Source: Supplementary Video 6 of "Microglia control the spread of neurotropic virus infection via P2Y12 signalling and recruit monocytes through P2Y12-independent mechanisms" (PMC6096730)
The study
The authors ask how microglia, the resident immune cells of the brain, respond to cells infected with a neurotropic herpesvirus (pseudorabies virus), and whether purinergic receptors are involved. They use mice, human tissue and primary mouse cell cultures.

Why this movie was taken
It is the uninfected control for a matching recording of a virus-infected culture. Primary mouse microglia were seeded on top of a sparse astroglial (astrocyte) culture, so that single microglia could be tracked over long distances. No virus was added. Microglia come from Cx3Cr1+/gfp mice and express GFP (green); astroglia carry no label and are seen in phase contrast (grey). Single panel, phase contrast and fluorescence merged, one image every 10 min for about 24 h; the clock printed in the frames runs from 0 h to 23 h. The coloured line is the tracked path of one microglial cell, changing from red to blue as time passes. Scale bar 100 µm.

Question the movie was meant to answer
How do microglia move in an astroglial culture without infection, and how do they behave towards the astrocytes they meet?

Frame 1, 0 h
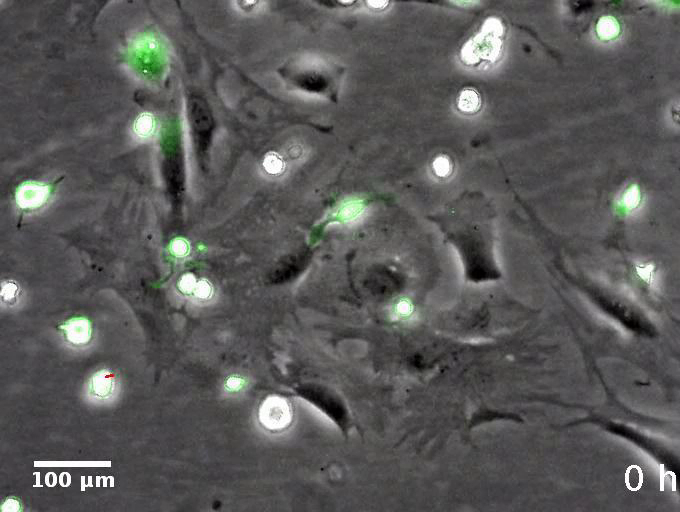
This culture pairs two glial types: large, flat astroglia that stick firmly to the dish, and small, mobile microglia seeded on top. The microglia express GFP from one Cx3cr1 allele, so the reporter marks cell identity and says nothing about activation. In other work, microglia crawl by extending actin-driven protrusions and sample neighbours by touch. They also sense ATP and ADP leaking from injured cells through purinergic receptors such as P2Y12, which can turn wandering into directed migration. With no virus added, this recording should show how microglia move and treat astrocytes when infection supplies no such signal.

At the start, the astroglia are thinly spread with wide gaps between them, and several stretch out long processes. Most GFP-positive microglia are compact and phase-bright, so they are probably still weakly spread after seeding. A few have already polarised: one near the centre lies elongated across the astroglial layer with processes at both ends, and another below the upper-left astroglia extends a thin, branched process. Some round, bright cells show little or no GFP and could be dying, loosely attached or dividing cells; one frame cannot tell. The tracked microglia, at lower left, is rounded, away from any obvious astrocyte body, and has barely begun its path.

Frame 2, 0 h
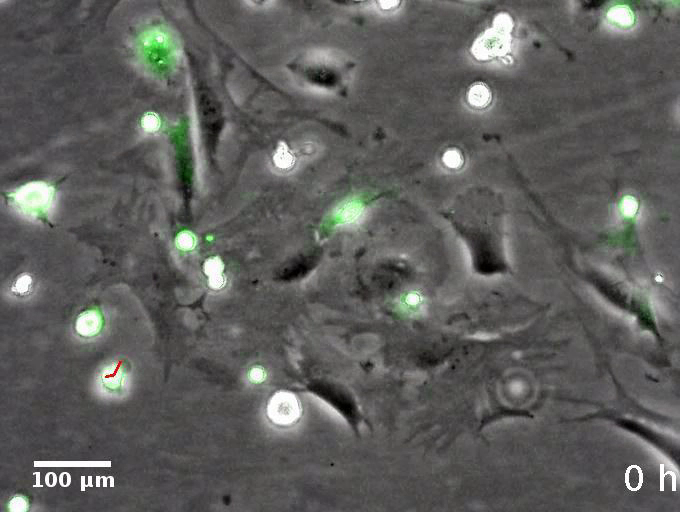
The microglia are already probing within the first hour, extending and withdrawing protrusions while the astroglia keep their shapes. This speed fits fast actin remodelling and weak, short-lived adhesions, and with no virus present it probably reflects basal exploration.

The microglion below the upper-left astroglia has pulled in its branched process and rounded up. At the far left, another has broadened into a triangle with a third process. A microglion near the centre now spreads a faint GFP-positive skirt over the astroglial layer, and GFP also appears along the tip of the long astrocyte at right, probably a microglion flattening there. The astrocyte shows no obvious reaction.

The tracked microglion stays compact. Its short path is largely the drift shared by the whole field, so it is not yet evidence of migration. The adjoining pair of bright cells has swung round together, which suggests loose attachment, though it does not establish whether they are dying or dividing.

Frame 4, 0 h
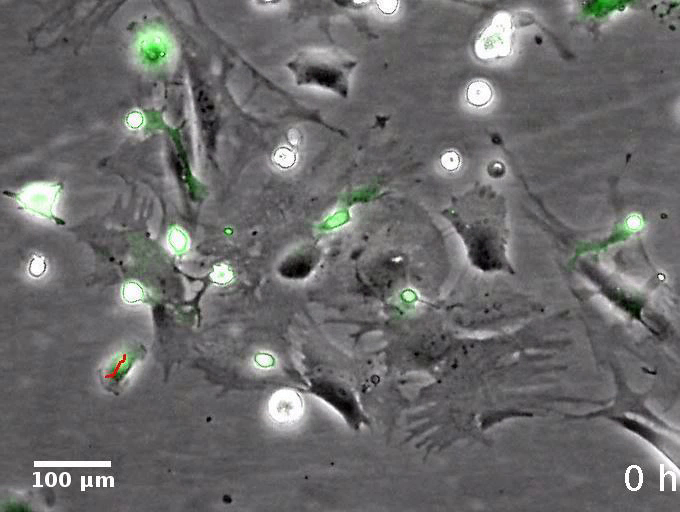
The microglia are now switching from probing to crawling, and the astroglial layer is what they crawl onto. The microglion just above the tracked cell first stretched out with a pointed protrusion toward the nearby astroglial edge. Its body then followed by about 70 µm in roughly 20 min and climbed onto the layer, where a thin GFP-positive sheet now spreads ahead of it. This order fits actin-driven protrusion, adhesion and then contraction pulling the body forward.

The tracked microglion has flattened from a bright, rounded cell into an elongated one pointing toward the same astroglia, a sign of firmer adhesion, though it has advanced little. At right, another microglion has drawn its broad skirt into a long process reaching the elongated astrocyte.

The bright pair noted earlier now looks like one GFP-positive body joined to dark branched processes, so it probably includes a live microglion. The astroglia stay spread, so contact causes no visible harm.

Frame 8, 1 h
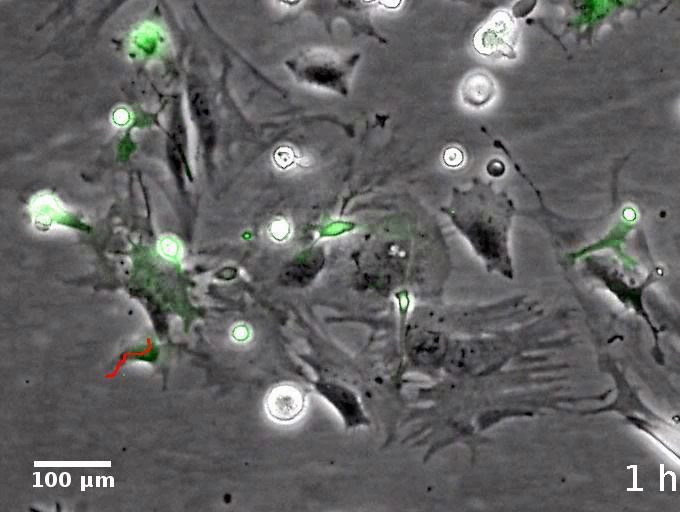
The microglia are now committing to the astroglia, either spreading over them or reaching for them. The microglion that climbed onto the left-hand astroglia lost its bright, rounded body within about 30 min as it flattened into a wide GFP-positive sheet, which fits strong adhesion and lamellipodial spreading. The tracked microglion has crawled roughly 45 µm to the lower end of the same astrocyte, its first clear migration. Chance contact or a local cue could explain this.

The far-left microglion traded its triangular shape for one thick process that touches the astroglial edge. A round, GFP-negative body that lay below it moved to its side within 10 min and stayed there, possibly captured, though engulfment is not visible. At right, the microglion's process has forked along the astrocyte, and near the centre another has extended a long, thin process.

The bright pair was evidently two cells: the round one moved away, leaving a branched, weakly GFP-positive cell. The contacted astroglia remain spread.

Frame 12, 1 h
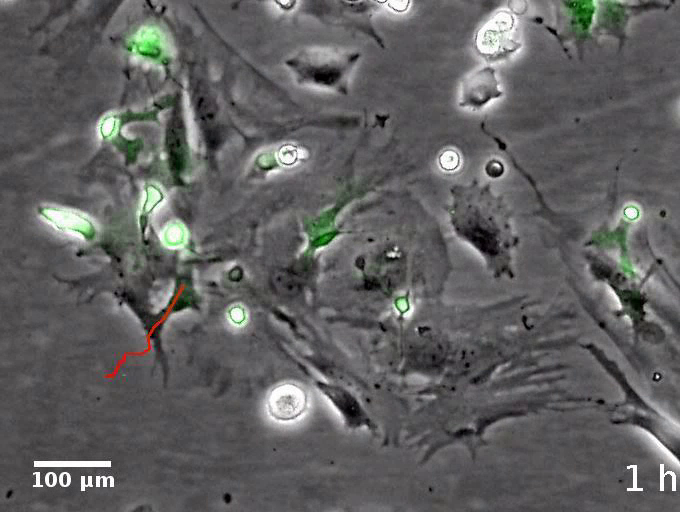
The microglia treat the astroglia as a surface to patrol, and their attachment is quickly reversible. The microglion that had spread over the left-hand astrocyte narrowed into a spindle and apparently moved up off it within about 20 min, ending as a compact body trailing a thin tail. "Committing" in my last note was therefore too strong. This sequence fits release of adhesions and rear contraction. The astrocyte left behind stays spread.

The tracked microglion meanwhile advanced about 80 µm in 40 min, following the astrocyte's lower process and edge. Such contact guidance needs no long-range chemical signal, though one is not excluded.

Near the centre, a rounded cell became irregular and more clearly GFP-positive. It was then gone, and a GFP-positive cell lay beside a round, GFP-negative body; if they are the same cell, it crossed roughly 75 µm in 10 min. The round body beside the far-left microglion is no longer distinct, but engulfment and detachment look alike here. At upper right, a round cell flattened into a polygon, so it was adhering rather than dying.

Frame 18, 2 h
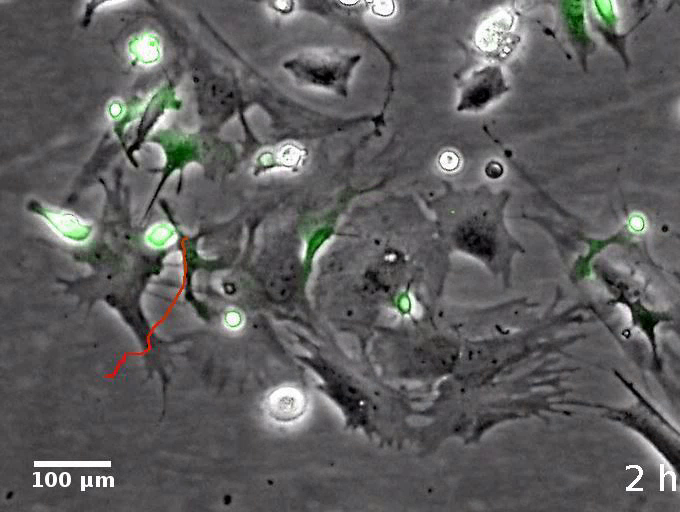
The microglia keep sampling the astroglia and also each other, and when one stops advancing it stays busy reshaping. The tracked microglion crept about 60 µm further along the astroglial border, mostly in the first 40 min, then nearly stalled. It now lies flat and drawn out, with thin processes at its ends and a side branch, probably because several competing protrusions pull with no dominant direction.

At upper left, one microglion's process reached the compact cell with the thin tail. They stayed in contact for about 20 min, then separated within 10 min. The compact cell is no longer distinct, and a flattened GFP-positive cell with trailing tails lies just above; it may have spread there, but I cannot trace identity. The topmost microglion rounded up, showing attachment still reverses.

In those last 10 min the upright, spindle-shaped astrocyte beneath these microglia tilted over and moved toward one of them. Its own adhesions may have failed, or the microglia may have pulled; the frames cannot separate these. Right of centre, a ragged astrocyte spread into a smoother polygon. No contacted astrocyte is lost.

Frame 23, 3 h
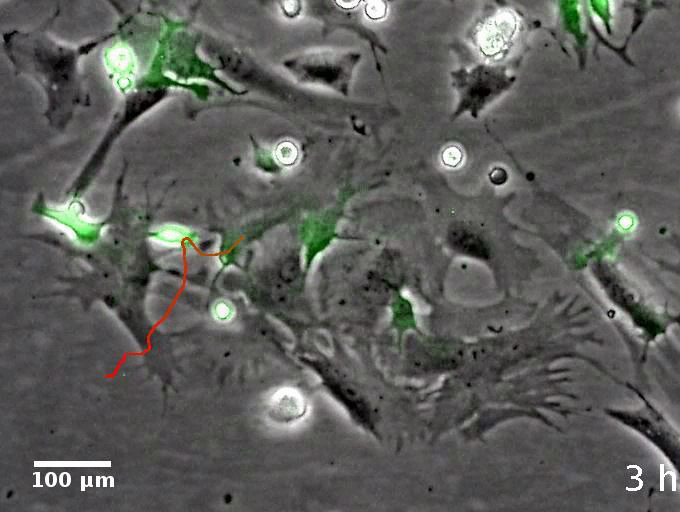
The upper-left astroglia have shifted while carrying microglia, and the tracked microglion has restarted. The spindle-shaped astrocyte there swung into a long diagonal within about 20 min and its neighbours drew upward, leaving a broad gap with a smooth, concave edge. Contractile astroglia losing weak adhesions would do this; microglia lay on both sides, so their pull is possible.

The tracked microglion turned sharply, abandoned the astroglial border and crossed the neighbouring layer, covering roughly 90 µm in 50 min, so its stall was a pause during reorientation. A thin GFP-positive sheet now bridges the space between it and the elongated central microglion; chance, shared substrate or signalling could explain this approach.

One upper-left microglion shows the crawling cycle clearly: it spread a broad front onto the upper astroglia, stretched a long tail behind, then pulled that tail in and flattened beside another microglion. Rear release took longest, consistent with adhesions that must be broken by contraction.

The compact microglion in the central astroglia flattened too, and phase-bright debris beside it vanished; uptake is possible but unproven. A round, GFP-negative body is visible again against the far-left microglion.

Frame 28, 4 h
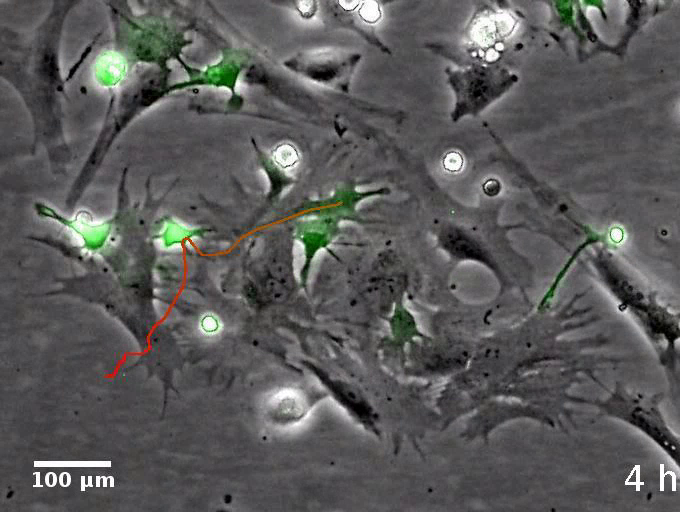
The tracked microglion has kept its new heading, travelling about 130 to 140 µm over the astroglia in 50 min, faster than on any earlier leg. It slowed only once it lay against the central microglion, where it now spreads several processes. A stable leading front probably drove the run, and contact may have disrupted that polarity, though a spontaneous pause fits too. The central microglion stayed in place, so this looks like a meeting of neighbours rather than recruitment to injury.

At upper left, one microglion separated from its flat neighbour, crawled along the astroglial edge and then narrowed its rear into a tail, another round of slow rear release. At right, a GFP-positive process about 115 µm long appeared within 10 min, bridging two astroglia.

The two microglia flanking the left astrocyte only reshaped. The round body beside the far-left one remains intact, which weakens the case for engulfment. Blebs now edge a bright, rounded cluster at upper right with little GFP. Blebbing accompanies both death and respreading of a rounded cell, so its fate is open; no microglion visibly heads there.

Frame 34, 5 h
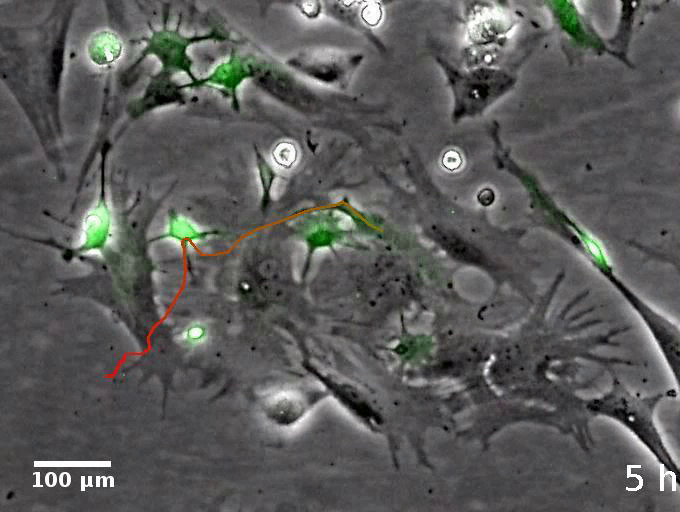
The tracked microglion has disengaged from its central neighbour, so their meeting was a passing contact. After lingering for about 20 to 30 min, it slid past and headed roughly 60 µm onward, thinning into a faint GFP-positive sheet over the astroglia. The neighbour stayed put.

The microglia also show how they test directions before settling on one. The far-left cell thrust out a broad process away from the astrocyte and largely withdrew it within about 10 min. It then grew a straight, thin process that lengthened to about 75 µm in 20 to 30 min and ended in a bulb on the lower process of the upper astrocyte. The outline of the round body now lies within this cell's GFP-positive area, reopening the case for engulfment, though it could simply lie on top.

At right, the microglion retracted its bridging process and stretched along the elongated astrocyte, probably by contact guidance. Its bright, rounded soma drew out into the middle of the spindle. That astrocyte's process narrowed under it, but the astroglia remain attached.

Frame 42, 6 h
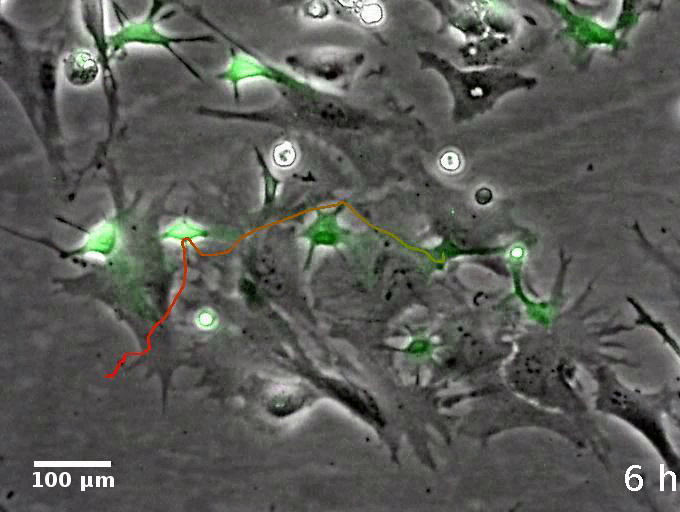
The tracked microglion has become one of two converging cells. It kept its heading for about 90 µm, then extended a process that now appears to meet the microglion from the long right-hand astrocyte. That neighbour first branched toward this area, then left its astrocyte and covered roughly 100 µm in about 20 min, rounding its soma again on the way. Mutual attraction or chance would both fit.

Two astroglia lost their hold at about the same time. The elongated right-hand astrocyte thinned to a thread beneath the departing microglion and then disappeared from its old position. The diagonal astrocyte at upper left recoiled within about 20 min, away from the far-left microglion's thin process, which shortened as it went. Weak adhesion and recoil could explain both; pulling by microglia is possible. In contrast, the bright, blebbing cluster at upper right flattened into dark, adherent cells, so those blebs did not mean death.

The far-left microglion spread a faint GFP-positive sheet over its astrocyte. The outline of its round body faded, compatible with internalisation or loss of focus. The rounded microglion at upper left lost most GFP and became vesicular, suggesting death with protein leakage; no neighbour evidently engulfed it.

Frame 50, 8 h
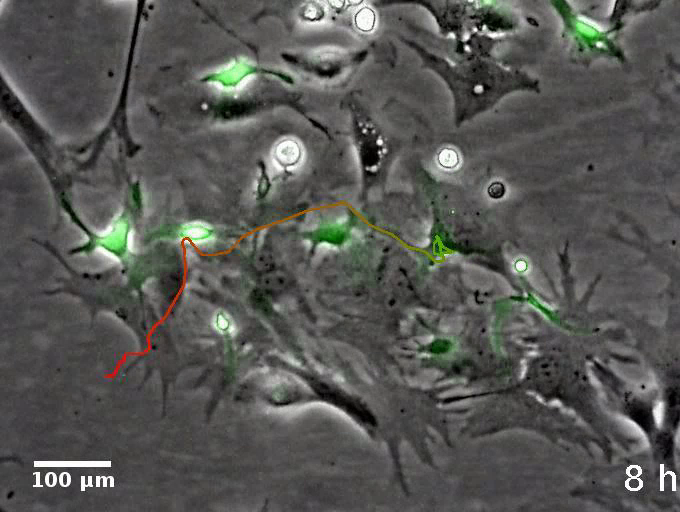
One astrocyte has divided, so this uninfected layer contains healthy, cycling cells. It pulled in its flat body above the central microglia, rounded up within about 20 min, leaving one process attached, and pinched in two within another 10 min. Both daughters flattened again over the next half hour or so, one of them with bright granules. This fits mitotic rounding, in which cells weaken adhesion to the substrate and build a contractile actin cortex (PMC10104879). The microglion that had lain along it stayed nearby and reshaped, but attacked neither mother nor daughters.

The tracked microglion made only short, tangled moves within about 30 µm, still spreading processes, so its persistent run has become local exploration. Its right-hand neighbour drew away into a spindle and grew a second process. The bright, rounded soma lagged behind on a thin stalk, so the protrusions advanced well ahead of the cell body. At lower left, a rounded GFP-positive cell put out a long process, showing it is alive. At upper left, a microglion met the vesicular dying cell before both left view, so engulfment remains unresolved.

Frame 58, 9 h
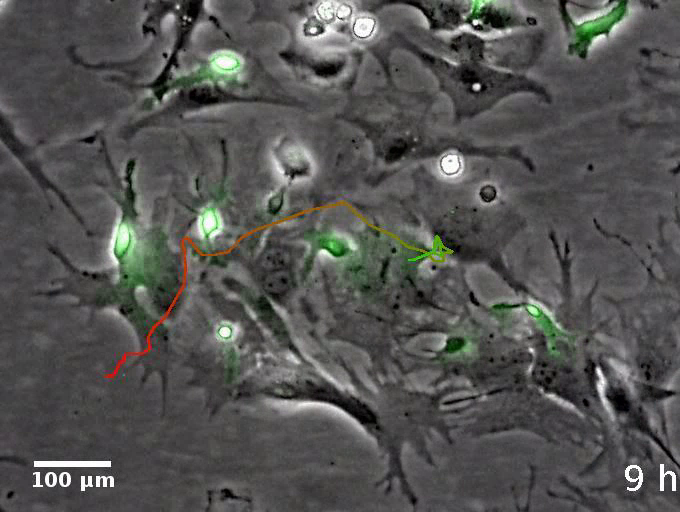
The microglia at left are switching between two ways of probing, spreading sheets and then resolving them into thin processes, while the soma barely moves. The microglion beside the first bend in the tracked path lay horizontally, pushed a faint GFP-positive sheet upward, then turned its body upright with several thin processes reaching that way; parts of the sheet probably retracted while adhered strands stayed. The far-left microglion slimmed from a triangle to a spindle, still fanning over its astrocyte.

The long astroglial processes ending near it thinned or withdrew, and a dark, probably astroglial cell entered from above, first by a beaded process. The upper microglion reached toward it and made contact. Spontaneous astroglial remodelling explains this as well as pulling does.

At right, the lagging soma caught up with its own spindle-shaped front, travelling about 60 µm and flattening into the cell. Protrusion first and soma second is the crawling cycle again, here spread over hours.

The tracked microglion stays in local exploration, making one sidestep of about 50 µm. The large round cell above the central microglia lost its brightness and became irregular, either reattaching or dying.

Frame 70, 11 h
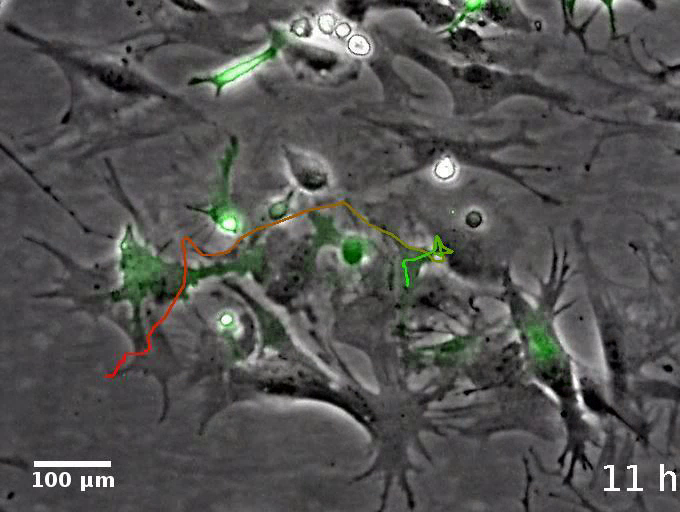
The microglia keep choosing directions provisionally, and one now reaches a group of round, phase-bright bodies at the top. This is not the earlier blebbing cluster farther right. The upper microglion flattened its rounded soma over an astrocyte and stood briefly on three processes. It then lengthened one toward the bodies and became a spindle touching them. Signals from dying cells could attract it, but it is unknown whether these bodies are dead, and chance contact fits too. No engulfment is visible. The astrocyte beneath slid away in the other direction, probably by its own movement.

The far-left microglion grew a process upward for over 100 µm until it nearly met the upper microglion, then withdrew most of it within about 20 min. It then flattened, and a broad GFP-positive arm now runs from it across the neighbouring astroglia.

At right, the microglion spread its soma flat over an astrocyte. That astrocyte has narrowed but stays attached. The tracked microglion moved only about 40 µm. The irregular cell above the central microglia now has a pointed process, so it is probably reattaching.

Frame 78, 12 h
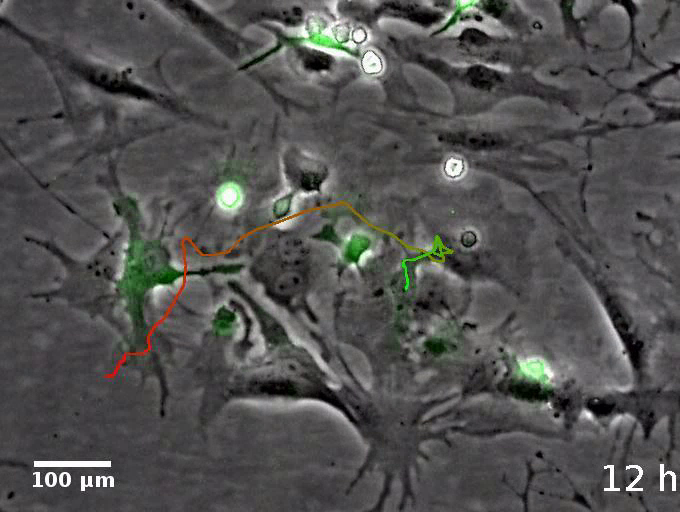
The astrocyte beneath the right-hand microglion has let go, probably to divide. It held its shape for about 10 min, then retracted its lower end first and its long upper processes within the next 10 min, becoming a bright, rounded mass. It then lengthened into two parts and flattened along the neighbouring astroglial strand, where an additional dark cell now lies beside it across a narrow gap. The order and speed match the division seen earlier, so mitotic rounding is more likely than simple adhesion failure, though the overlapping microglion hides the split itself. The microglion stayed on it, rounded up, and visibly harmed neither part.

The upper microglion moved its body along its leading process in among the round, phase-bright bodies, drawing its rear into a tail. Attraction to them is possible, but they remain whole and uptake is unproven.

At left, one microglion drew in its process and rounded up, abruptly at the end; detachment, division or death could follow. The rounded cell below it flattened, and the far-left cell narrowed its broad arm to a thin process. The tracked microglion barely moved.

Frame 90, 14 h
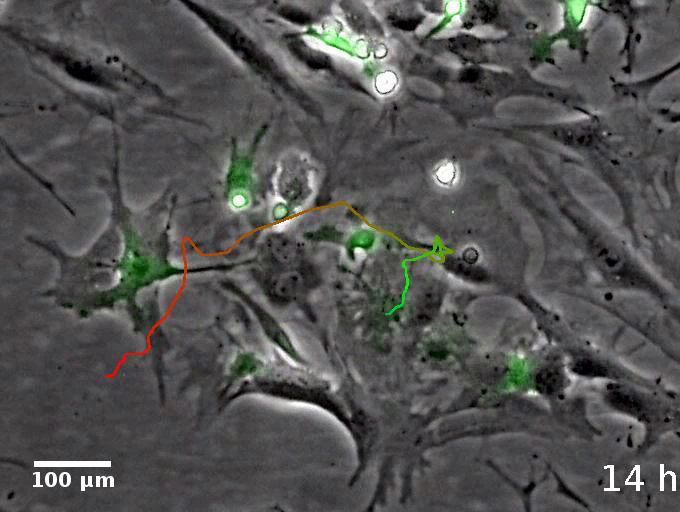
The astroglia have rebuilt their layer at right, while the microglia mainly reshape. After the right-hand astrocyte rounded and respread, the cell beside it, possibly its sister, pushed a fan of finger-like protrusions into the bare gap, and the large flat astrocyte sent a process to meet it. Within about 80 min they had joined into one strand with smooth, concave edges, which suggest tension. The long astrocyte bordering this gap meanwhile shifted its cell body about 90 µm up its own length. Ordinary astroglial motility would explain this; no microglion leads it.

The rounded microglion at upper left is alive: it respread upward into a body with two processes, still carrying a bright bead at its rear. The right-hand microglion flattened into a star over the compact, dark astrocyte, which persists. The tracked cell crept only about 40 µm.

The upper microglion stays among the round bodies, which are still intact, while another branched microglion enters nearby. The irregular cell above the central microglia is now granular and ragged, which weakens my reading of reattachment and favours degeneration.

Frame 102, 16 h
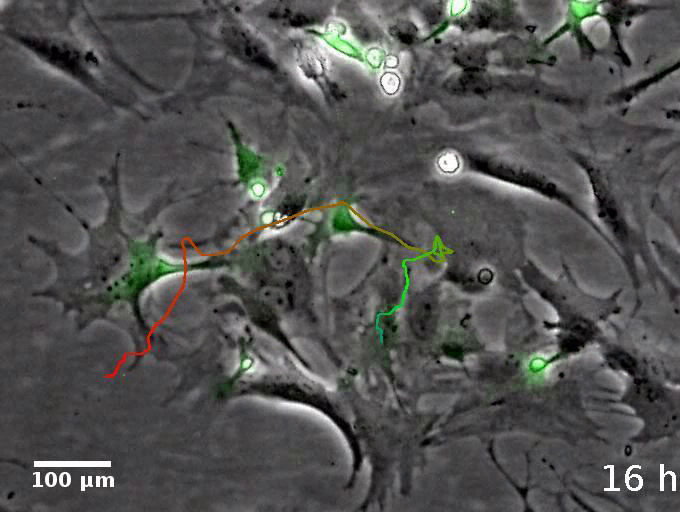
The astroglia at right are turning over their contacts again, so the layer I called rebuilt was temporary. The compact astrocyte beside the right-hand microglion spread a ragged, many-pointed sheet upward over roughly an hour. A long neighbouring astrocyte then shifted its cell body quickly up its length, leaving a gap with smooth edges, probably after its rear adhesions failed under tension. The microglion did not follow. It shrank from a flat patch to a bright, compact soma, joined to the spreading astrocyte by a thin process.

At the very end, the dark astrocyte lying along the upper microglion suddenly turned bright and granular and began to pull in. Contact is close, but nothing shows that the microglion caused this.

The granular cell above the central microglia lost its bright outline within about 40 min. Its edges drew out into pale streaks around a dark, granular core, so it may have flattened as much as degenerated. The microglia flanking it remain close, but uptake is not visible. The far-left microglion now carries dark granules or vacuoles, possibly ingested material. The tracked microglion stays faint and flat, creeping about 50 µm, still exploring locally.

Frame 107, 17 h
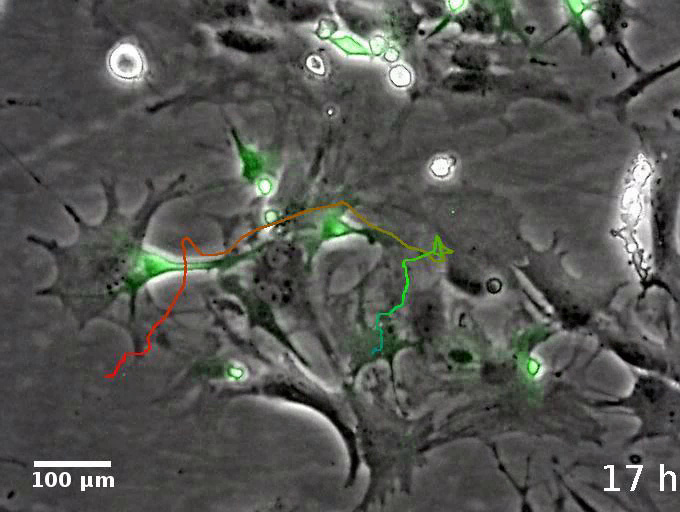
Three astroglia have rounded up, and they probably did so for different reasons. The long astrocyte at right held its stretched shape, then snapped into a bright, rounded body on a tapering tail within about 10 min, and about 20 min later it had lengthened and blebbed. The slender upper-left astrocyte became a bright sphere within about 20 min. No microglion touched either, and the speed and shape resemble the earlier division, so mitotic rounding is likely; simple recoil is not excluded.

The third was the astrocyte lying along the upper microglion. Over about 40 min it shrank to a small, bright body with a dark centre, trailing strands and leaving a fragment behind. It did not split, so detachment or death fits better. The microglion kept its place and engulfed nothing visibly, so whether it contributed is unknown.

The right-hand microglion withdrew its thin process from the spreading astrocyte, then fanned faint GFP-positive sheets around its soma. The far-left microglion narrowed, leaving the dark granules in the adjoining astrocyte, so my reading of them as its ingested cargo was probably wrong. The tracked microglion branched more clearly but crept only about 20 µm.

